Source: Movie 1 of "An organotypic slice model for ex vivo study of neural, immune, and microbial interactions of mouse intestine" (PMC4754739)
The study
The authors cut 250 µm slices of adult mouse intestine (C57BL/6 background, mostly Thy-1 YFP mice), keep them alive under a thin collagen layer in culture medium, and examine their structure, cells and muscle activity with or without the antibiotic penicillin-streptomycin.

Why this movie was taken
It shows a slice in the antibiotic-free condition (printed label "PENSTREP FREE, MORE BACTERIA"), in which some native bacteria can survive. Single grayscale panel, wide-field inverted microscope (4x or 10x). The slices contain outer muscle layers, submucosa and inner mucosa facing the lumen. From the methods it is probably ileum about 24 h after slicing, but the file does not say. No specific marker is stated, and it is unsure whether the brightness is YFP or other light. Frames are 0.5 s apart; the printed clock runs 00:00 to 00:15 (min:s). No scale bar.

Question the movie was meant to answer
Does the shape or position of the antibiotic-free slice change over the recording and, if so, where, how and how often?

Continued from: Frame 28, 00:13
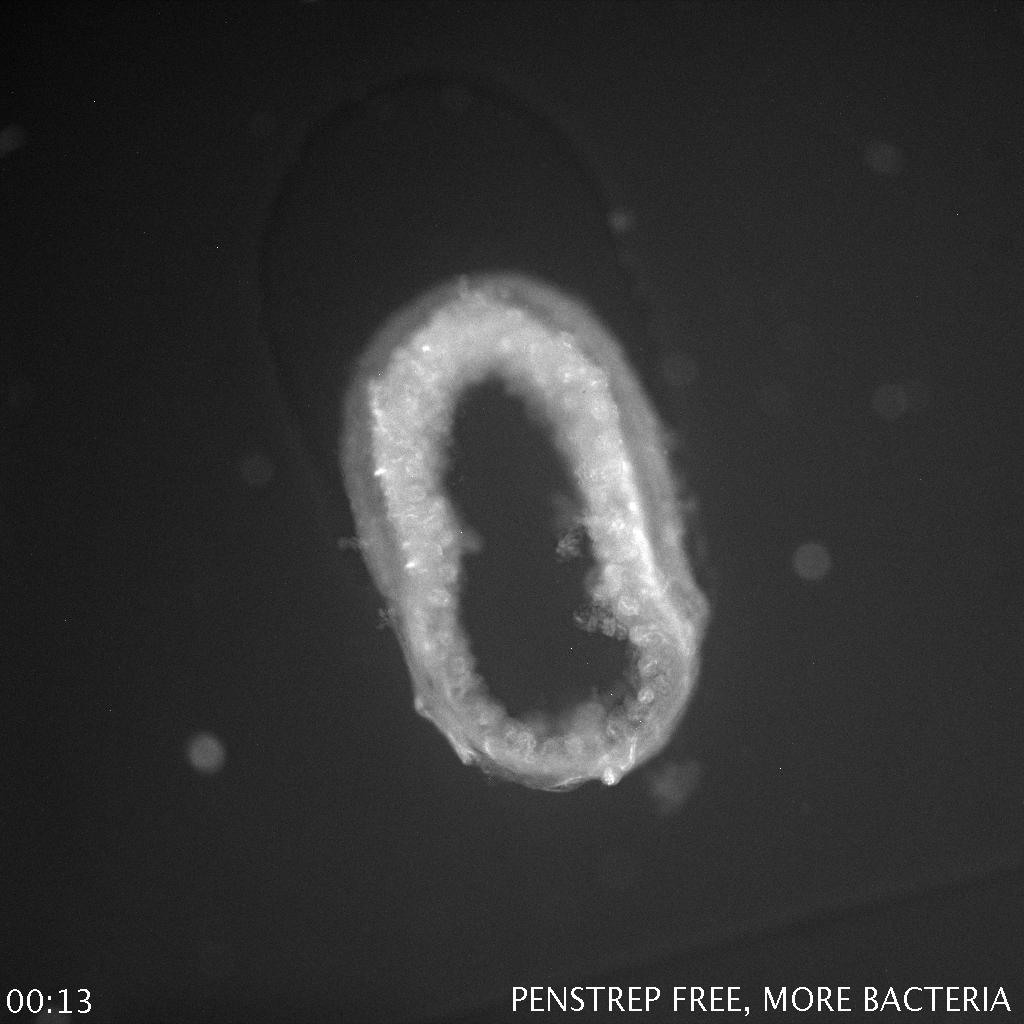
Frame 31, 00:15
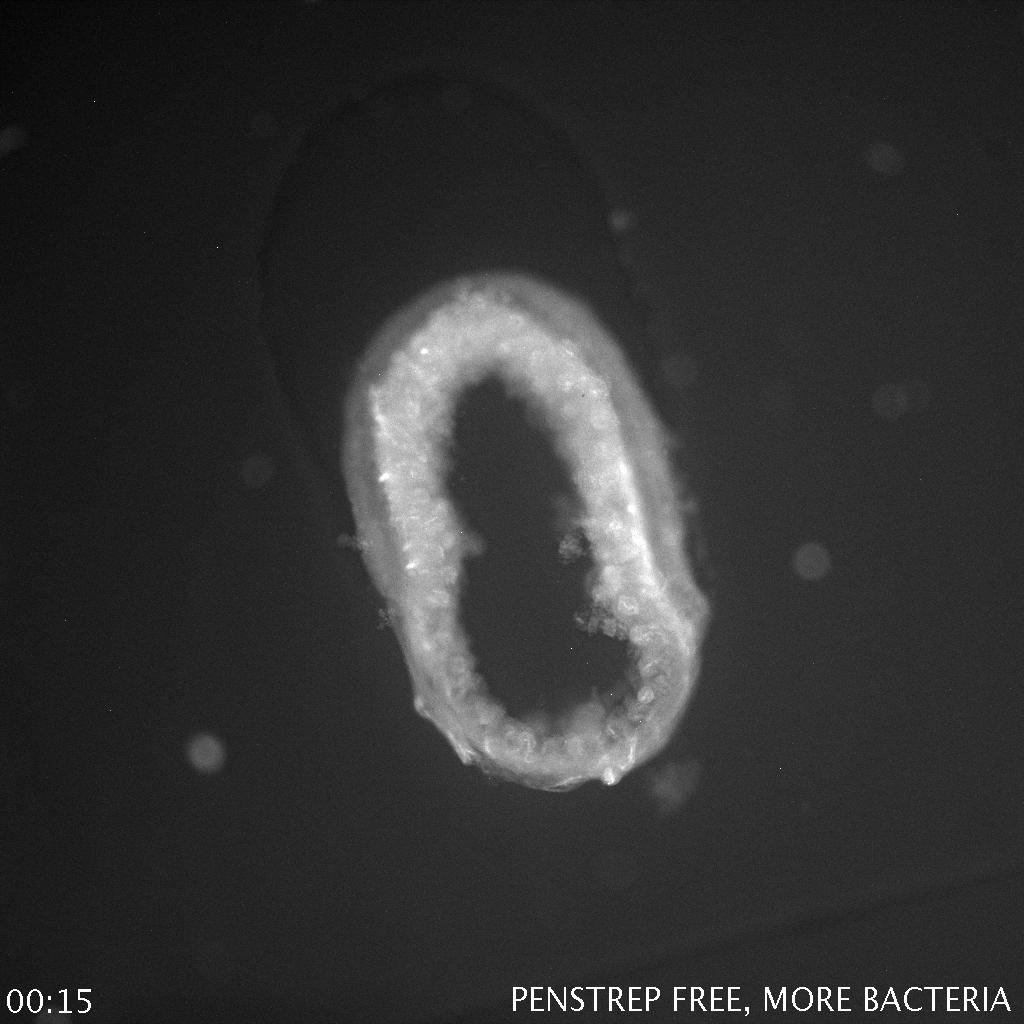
The muscle wall makes another weak pull on the free end, and the layers again move by different amounts. In the first half second the outer edge of the free end dips inward by under 1% of the slice's length and its mucosa by about 1%; both recover gradually over the remaining second. The mucosa at the shoulder on the ragged side draws back later, mostly between 14 and 14.5 s, and is still about 1.5% back when the tip has recovered. The outer band there looks thicker, the reverse of the thinning at the free end near 12 s. This supports partly independent mucosal motion, though contracting muscle also thickens and tilt remains possible.

In the last half second the bright mucosal spots midway along the smooth side shift inward and toward the fixed end, as they did before the tip retractions near 7 and 11.5 s. That may begin another cycle, but the recording ends before any further tip retraction.

Overall, the antibiotic-free slice makes small, local, reversible movements of about 1–3%. Its free end retracts seven times, on average every 2.3 seconds, without closing the lumen. Contracting muscle is the likeliest cause; the role of nerves or bacteria cannot be judged here.

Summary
The slice keeps a closed ring of smooth muscle around submucosa and mucosa. In intact gut, interstitial cells of Cajal pace this muscle with slow waves, and enteric neurons adjust how strongly it responds. Over 15 seconds the ring makes small, reversible movements, most likely local muscle contraction and relaxation. The free end pulls inward near 0.5, 3, 4.5, 7, 9.5–10, 11.5 and 14 s, with release between pulls; the pulls near 9.5–10 and 14 s are weak. The largest extension, about 2% of slice length beyond the starting position, comes at 1.5–2 s. The release near 7–8 s takes up to a second, while that after 11.5 s takes 1 to 1.5 s. An epithelial clump mostly moves with the tip, reaching into the lumen when the tip extends. Mucosa on the smooth long side moves inward near 1, 3.5, 6, 10.5 and 15 s. By 15 s the outer tip is extended again, while mucosa at the ragged shoulder remains drawn back. The opposite end stays still, and the lumen never closes. Muscle activity was not measured directly, so passive recoil and tilt may contribute.

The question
Yes, the slice changes shape, but it does not travel: its fixed end and the surrounding debris hold their places. The free end, smooth-side mucosa and luminal clump move back and forth by about 1–3% of slice length. Compare the extended tip near 2, 6, 8.5 and 13 s with the retracted tip near 0.5, 4.5, 7 and 11.5 s. The movie answers whether and where clearly. How often is fairly clear for the tip: seven retractions at gaps of 1.5–2.5 s, averaging about 2.3 s or 27 per minute, though sampled only every half second; the smooth side is less regular. In the companion recording of an antibiotic-treated slice, the wall makes one out-and-back movement near 1 s and then mainly creeps slowly. One slice per condition cannot show whether bacteria matter.

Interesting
First, the mucosa and outer wall move by different amounts, along the smooth side near 4 s and at the tip near 12 s. The outer band may thin as its muscle relaxes, the muscularis mucosae may act separately, or mucosa may slide on submucosa. Confidence in the difference is moderate, but in its cause low, because tilt could mimic this; fast volumetric imaging with calcium reporters in each muscle layer would test it.

Second, the smooth side and the tip move out of step, but not in a fixed order: the tip leads near 3 s, and the side leads near 7 and 11.5 s. Separate muscle stretches may contract independently, or elastic tissue may pass on a pull. Confidence is low with so few examples; calcium imaging around the whole ring would separate these, and tetrodotoxin would test nerve involvement.

Third, the recurrence, about 27 per minute, is close to but somewhat below the 32–44 per minute of contractions in isolated, perfused mouse intestine [PMC7817771]. Slow waves may still pace the slice at a modestly reduced rate, with contraction strength varying between waves. Confidence in recurrence is moderate, but in its cause low. Longer, faster, temperature-controlled recordings with simultaneous slow-wave electrodes would test this, and an ANO1 blocker would probe pacemaker dependence.

